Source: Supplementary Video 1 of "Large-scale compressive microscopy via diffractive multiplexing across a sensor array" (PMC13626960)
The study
The authors build a microscope with 48 separate camera sensors and a diffractive element that projects 15 shifted, overlapping copies of the sample, so that light from points falling in the gaps between sensors still reaches a sensor. A computer later separates the copies into one image.

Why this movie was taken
It is the raw data, before that separation. Wild-type (N2) young adult C. elegans, not labelled, move in a 2 cm × 2 cm × 70 µm microfluidic chip with 200 µm pillars, after 1 h without food. Green dark-field light: brightness is scattered light. The static background, including pillars, was subtracted. The 6 × 8 tiles are the sensors, outlined in blue; they appear to be drawn edge to edge, without the real gaps. One worm can appear several times, in one or several tiles. Recorded at 120 fps for 15 s; clock at bottom left. No scale bar; from sensor size and magnification, a tile spans roughly 1.2 × 1.6 mm of sample.

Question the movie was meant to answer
What do the individual sensors record, and how do the worm images in them change over time?

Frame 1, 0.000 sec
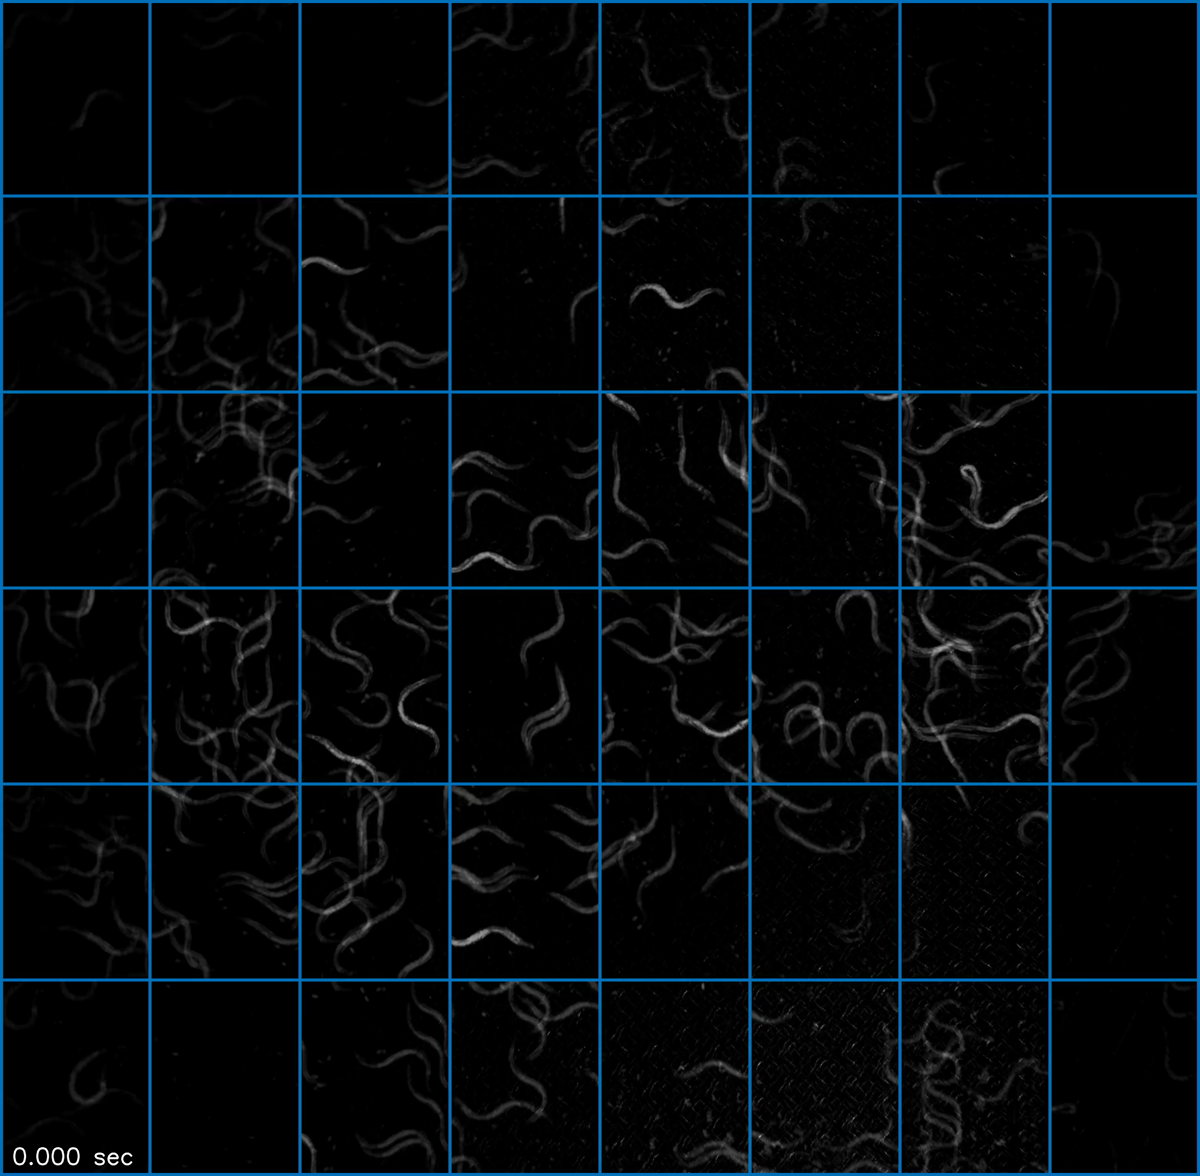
Young adult *C. elegans* are crawling or swimming here in a shallow, fluid-filled chip. Each worm is a pressurised tube inside a flexible cuticle, with dorsal and ventral bands of body-wall muscle. In known physiology, cholinergic motor neurons contract one side while GABAergic neurons relax the other, and stretch feedback helps pass the bend along the body. The 70 µm depth keeps the bending, which is dorsoventral, in the image plane, and pillars give the body something to push against. After an hour without food, worms typically shift from local search with frequent turns toward longer dispersal runs. The recording tests whether such posture changes can be followed through overlapped raw data.

At this instant the worms hold many phases of the locomotor repertoire: shallow S-shaped waves, deep C-shaped arcs and at least one hairpin bend that could belong to a sharp turn. Unlabelled tissue scatters the light, so whole bodies show but neurons and muscles do not. Nearly identical postures stacked within a tile are probably copies of one animal, so outlines do not count worms, and crossings need not be contacts. Brighter bodies may be overlapping or stronger copies. Direction and speed cannot yet be read.

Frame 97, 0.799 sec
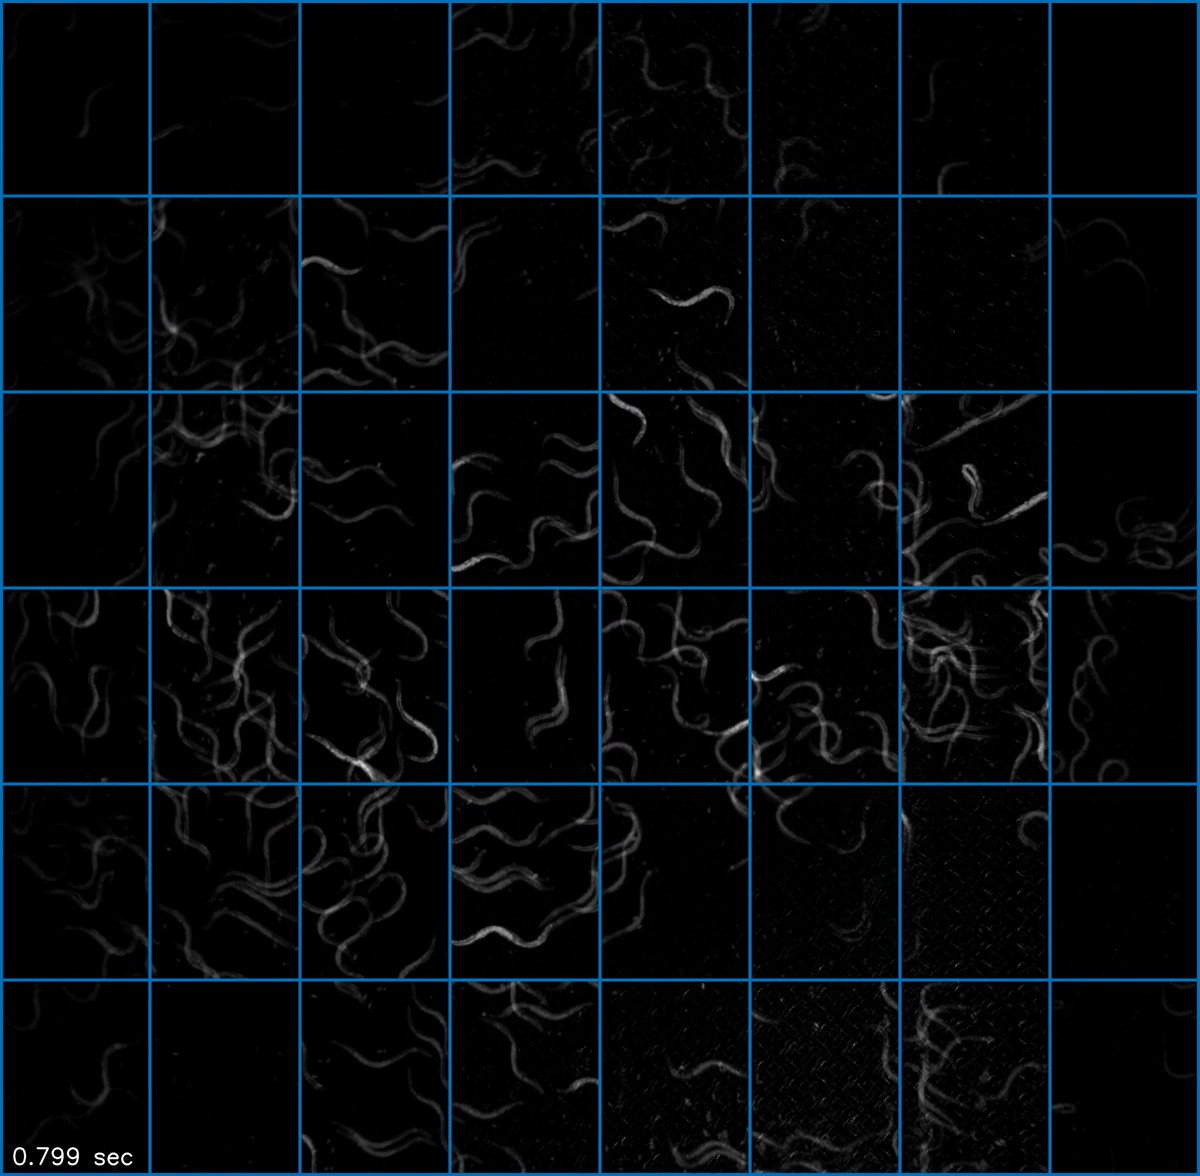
Most worms are now travelling by undulation, each body feeding through bends that stay nearly fixed in place. In the bright worm of the fifth tile in the second row, a new bend forms at the leading end while the central bend barely shifts. That suggests little slip, as in crawling: motor neurons and muscle start each bend at the front, and stretch feedback probably helps carry it backward relative to the body. The wave advances roughly half a cycle in 0.8 s, slower than the 1.5–2 Hz typical of free swimming, so the shallow chip and pillars probably give the body purchase. Which end is the head cannot be seen.

Stacked outlines lengthen and bend in step, which strengthens the copy reading. Bodies enter and leave tiles as worms cross sensor edges.

The hairpin in the third row, seventh tile, is one tightly folded worm. Its apex and both arms hold their place while the brighter body crossing its lower end straightens and slides away as a separate outline. Strong one-sided muscle contraction probably keeps it folded, as in a sharp turn.

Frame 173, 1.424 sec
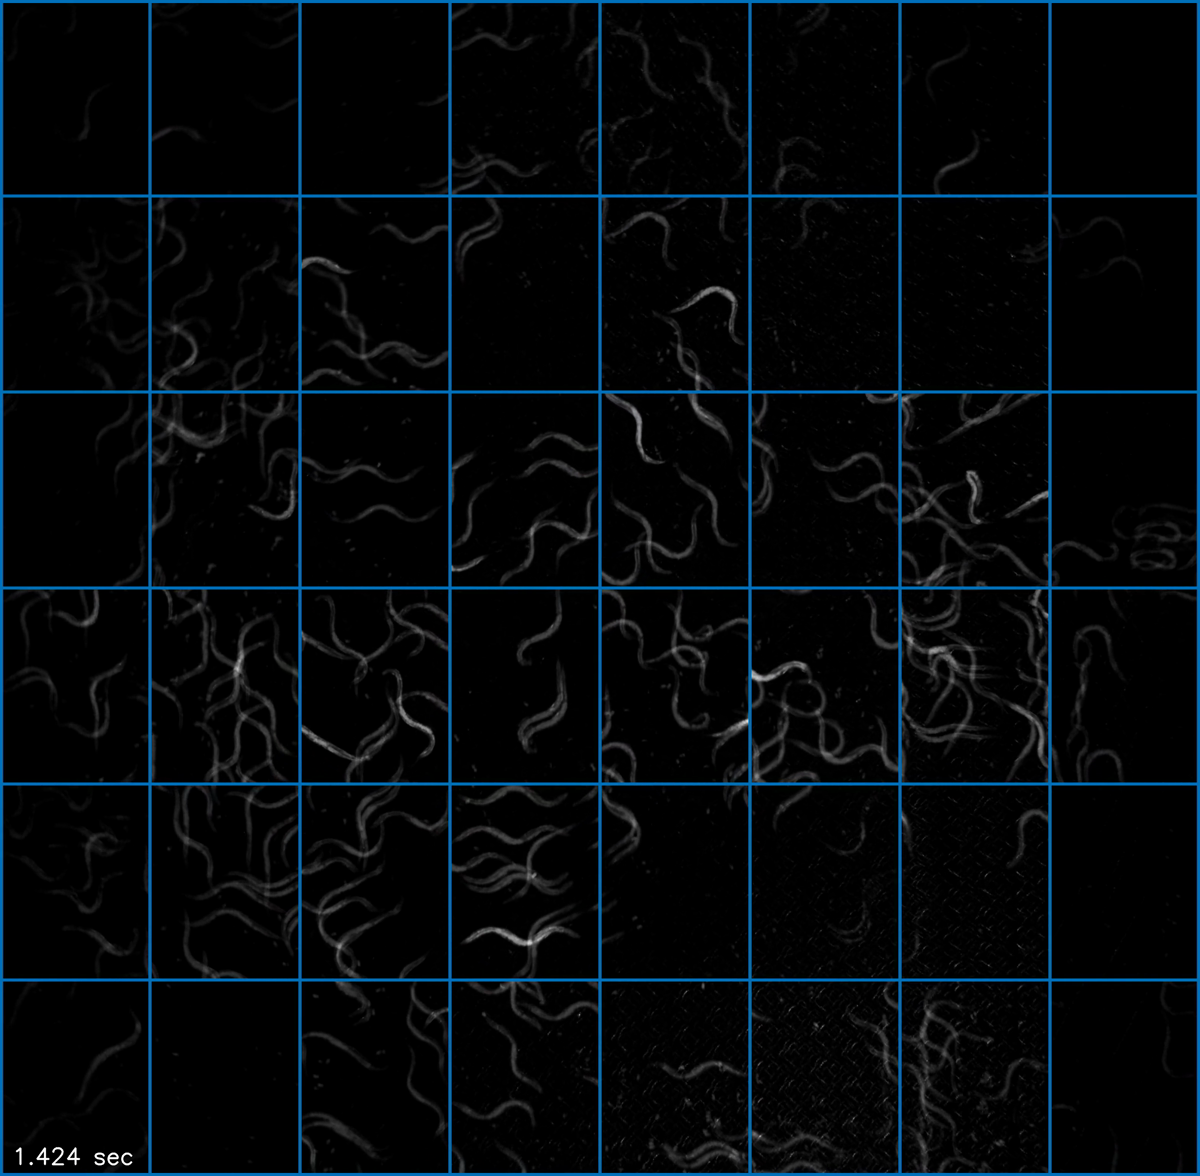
Most worms continue forward runs, each body threading through bends laid down by its leading end. In the second row, fifth tile, the bright worm pulls its trailing end into the crest and extends the other end down the far side, while the crest hardly moves. This again means little slip, so muscle contraction is turned efficiently into travel. Using the approximate scale, the body moves 0.2–0.3 mm in 0.6 s, or 0.3–0.45 mm/s. That is near the 0.5 mm/s reported for crawling without slip on plates and well above the 0.12 mm/s of swimming in open fluid (PMC2430527). The shallow chip and pillars probably help, as posts did in that study.

Other worms, such as the arcs in the first row, sixth tile, barely change, so activity differs between animals; they are probably pausing.

Paired arcs in the third row, fourth tile, lengthen together, as copies should.

In the third row, seventh tile, the folded worm begins to move: one arm shortens as the other extends, so the body is sliding around its own tight turn.

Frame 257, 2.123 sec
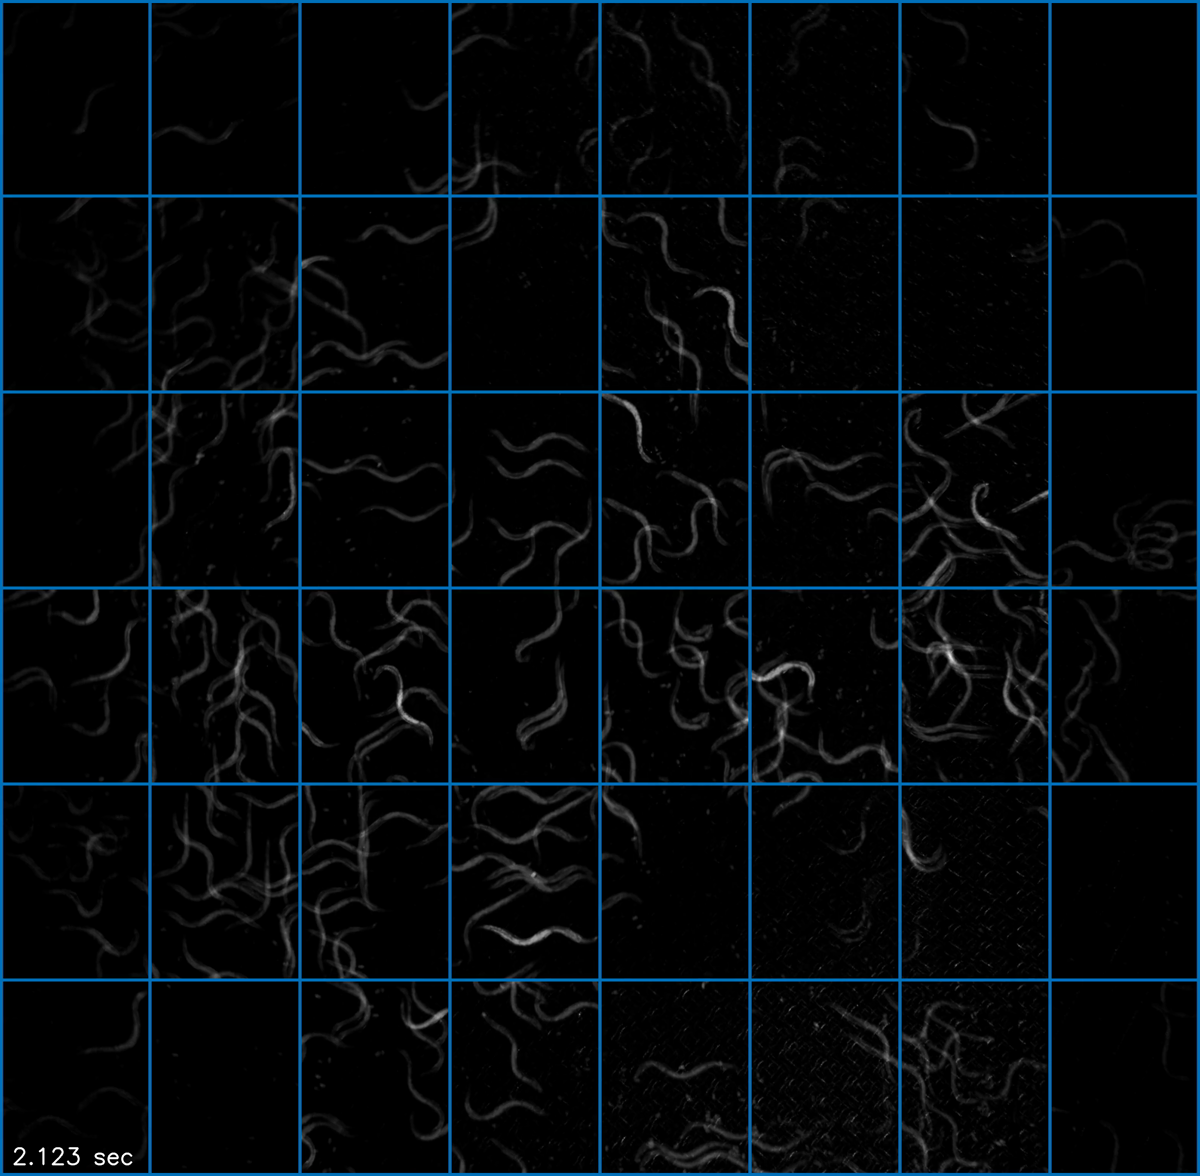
One worm is finishing a sharp reorientation while its neighbours keep running. In the third row, seventh tile, the fold's short arm is drawn up and around an apex that shifts little, as the other arm lengthens, leaving an open hook. One body threading its own bend explains this. Strong one-sided muscle contraction likely made the fold, and a travelling wave now pulls the body through it. In known omega turns that bend is ventral, but neither side nor head can be identified here.

The paired outlines in the third row, fourth tile, shift sideways together by roughly 0.25–0.3 mm in 0.7 s with their spacing kept, as copies should. The fourth row, fourth tile, barely changes, so pauses persist beside runs.

In the fifth row, seventh tile, one body enters while another withdraws at the far edge, with no continuation visible next door, as unshown sensor gaps would produce.

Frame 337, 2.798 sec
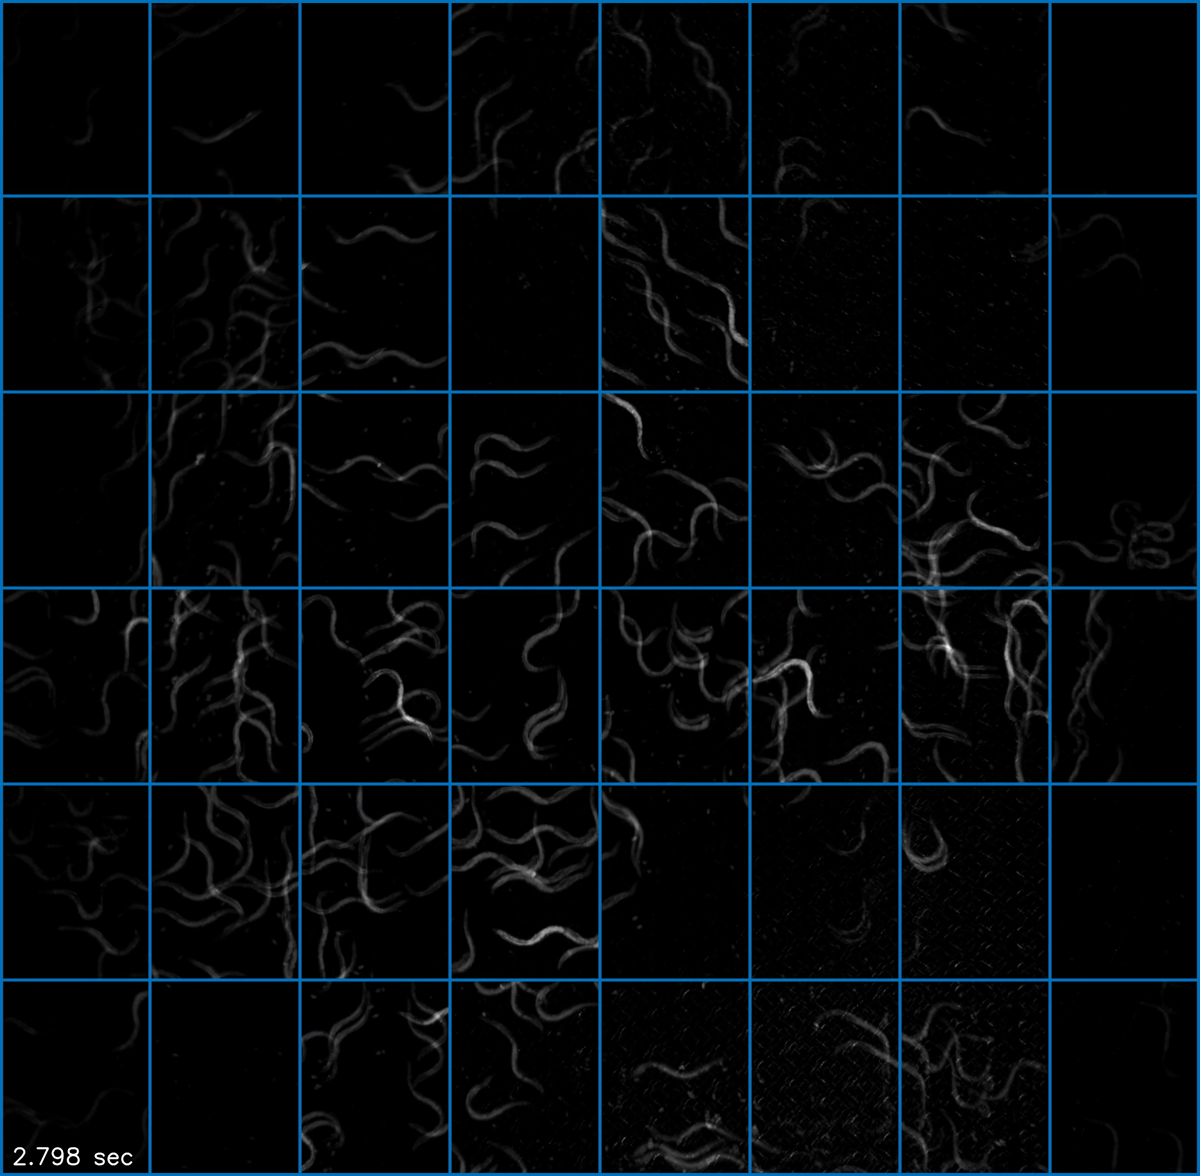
The worm that was turning has now left its tight bend, while another is just making one. In the third row, seventh tile, the hook opens as its trailing end is drawn past the apex, leaving a shallow curve. The strong one-sided contraction has probably passed off the tail. In the fifth row, seventh tile, the entering body curls its leading end from a J into a U, nearly reversing its heading. That could be an ordinary deep bend or the start of a sharp turn.

Forward runs continue. The paired outlines in the third row, fourth tile, keep moving at roughly 0.4–0.5 mm/s, and both leading ends bend steeply in step, as copies of one worm starting a new wave should.

The pause in the fourth row, fourth tile, has ended: all the outlines there open a tight terminal hook by about 2.3 s and push that end outward. Its one-sided contraction has probably relaxed as a new wave begins. The folded bodies in the third row, eighth tile, keep their looped outline while their ends slide along it, so those worms are active too, and neighbours remain unsynchronised.

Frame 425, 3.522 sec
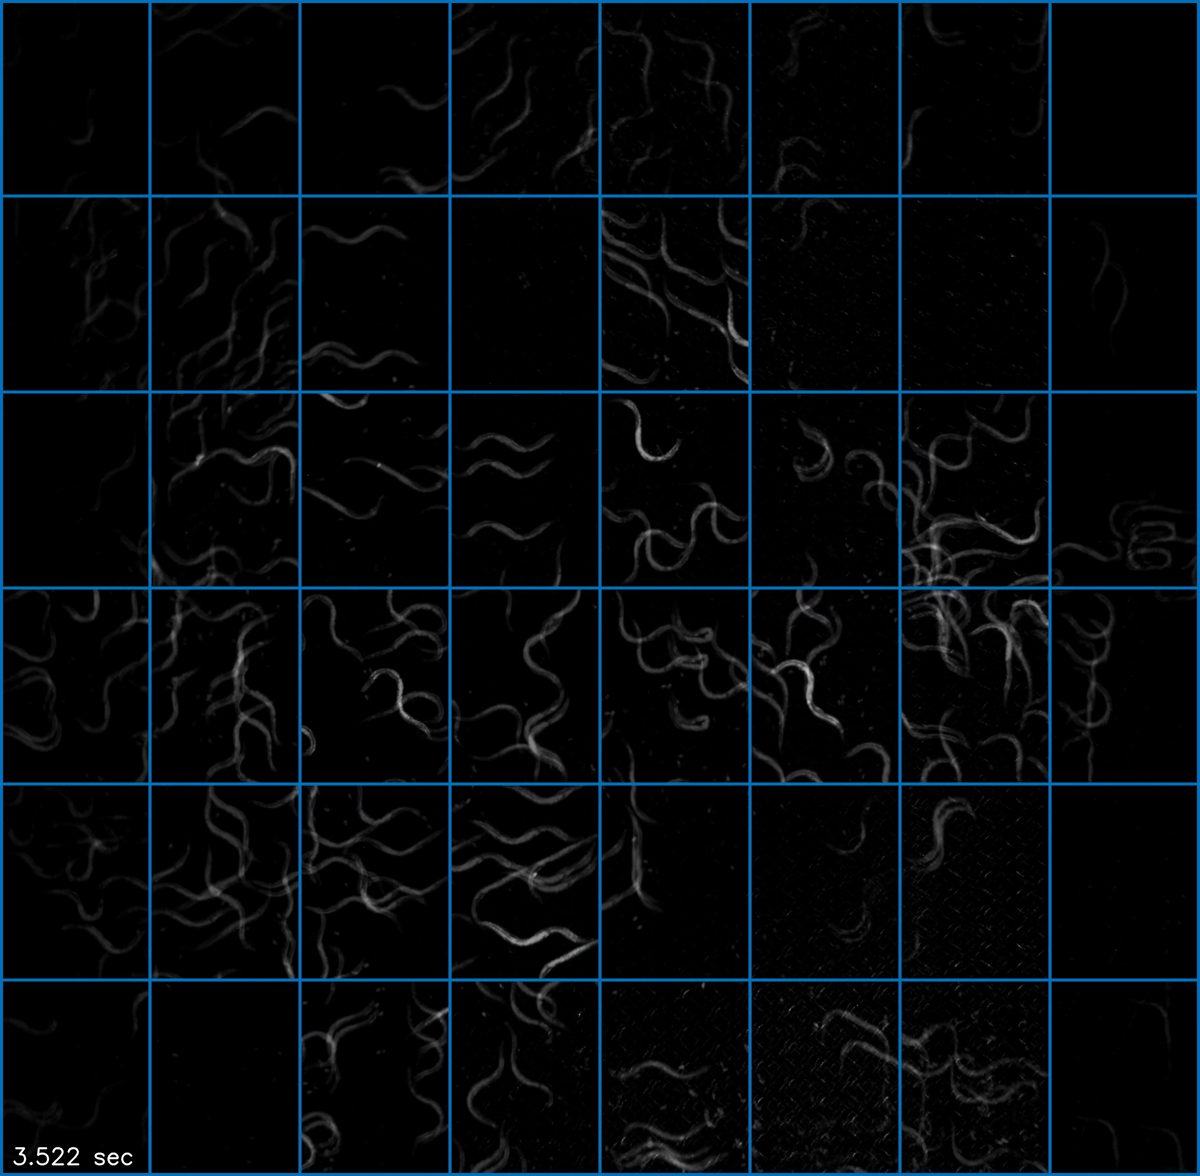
The deep bend begun last interval now looks like one half of a large undulation rather than an omega turn. In the fifth row, seventh tile, the U-shaped body drives its leading end up and over into a bend of the opposite sign, while its trailing arm is drawn into the trough, leaving an S. Alternating contraction of the two muscle bands explains this best.

In the fourth row, sixth tile, the bright worm pulls its trailing part through a fixed crest and starts a counterbend in front, again with little slip. The bright worm in the third row, fifth tile, curls its leading end into a hook, and the one that finished turning (seventh tile) lifts its leading end, so its undulation has resumed.

The paired outlines in the third row, fourth tile, have flattened together and no longer advance, so that run has probably paused or begun reversing. The upper body in the fourth row, fourth tile, lengthens, confirming its pause ended; the first-row, sixth-tile arcs remain still.

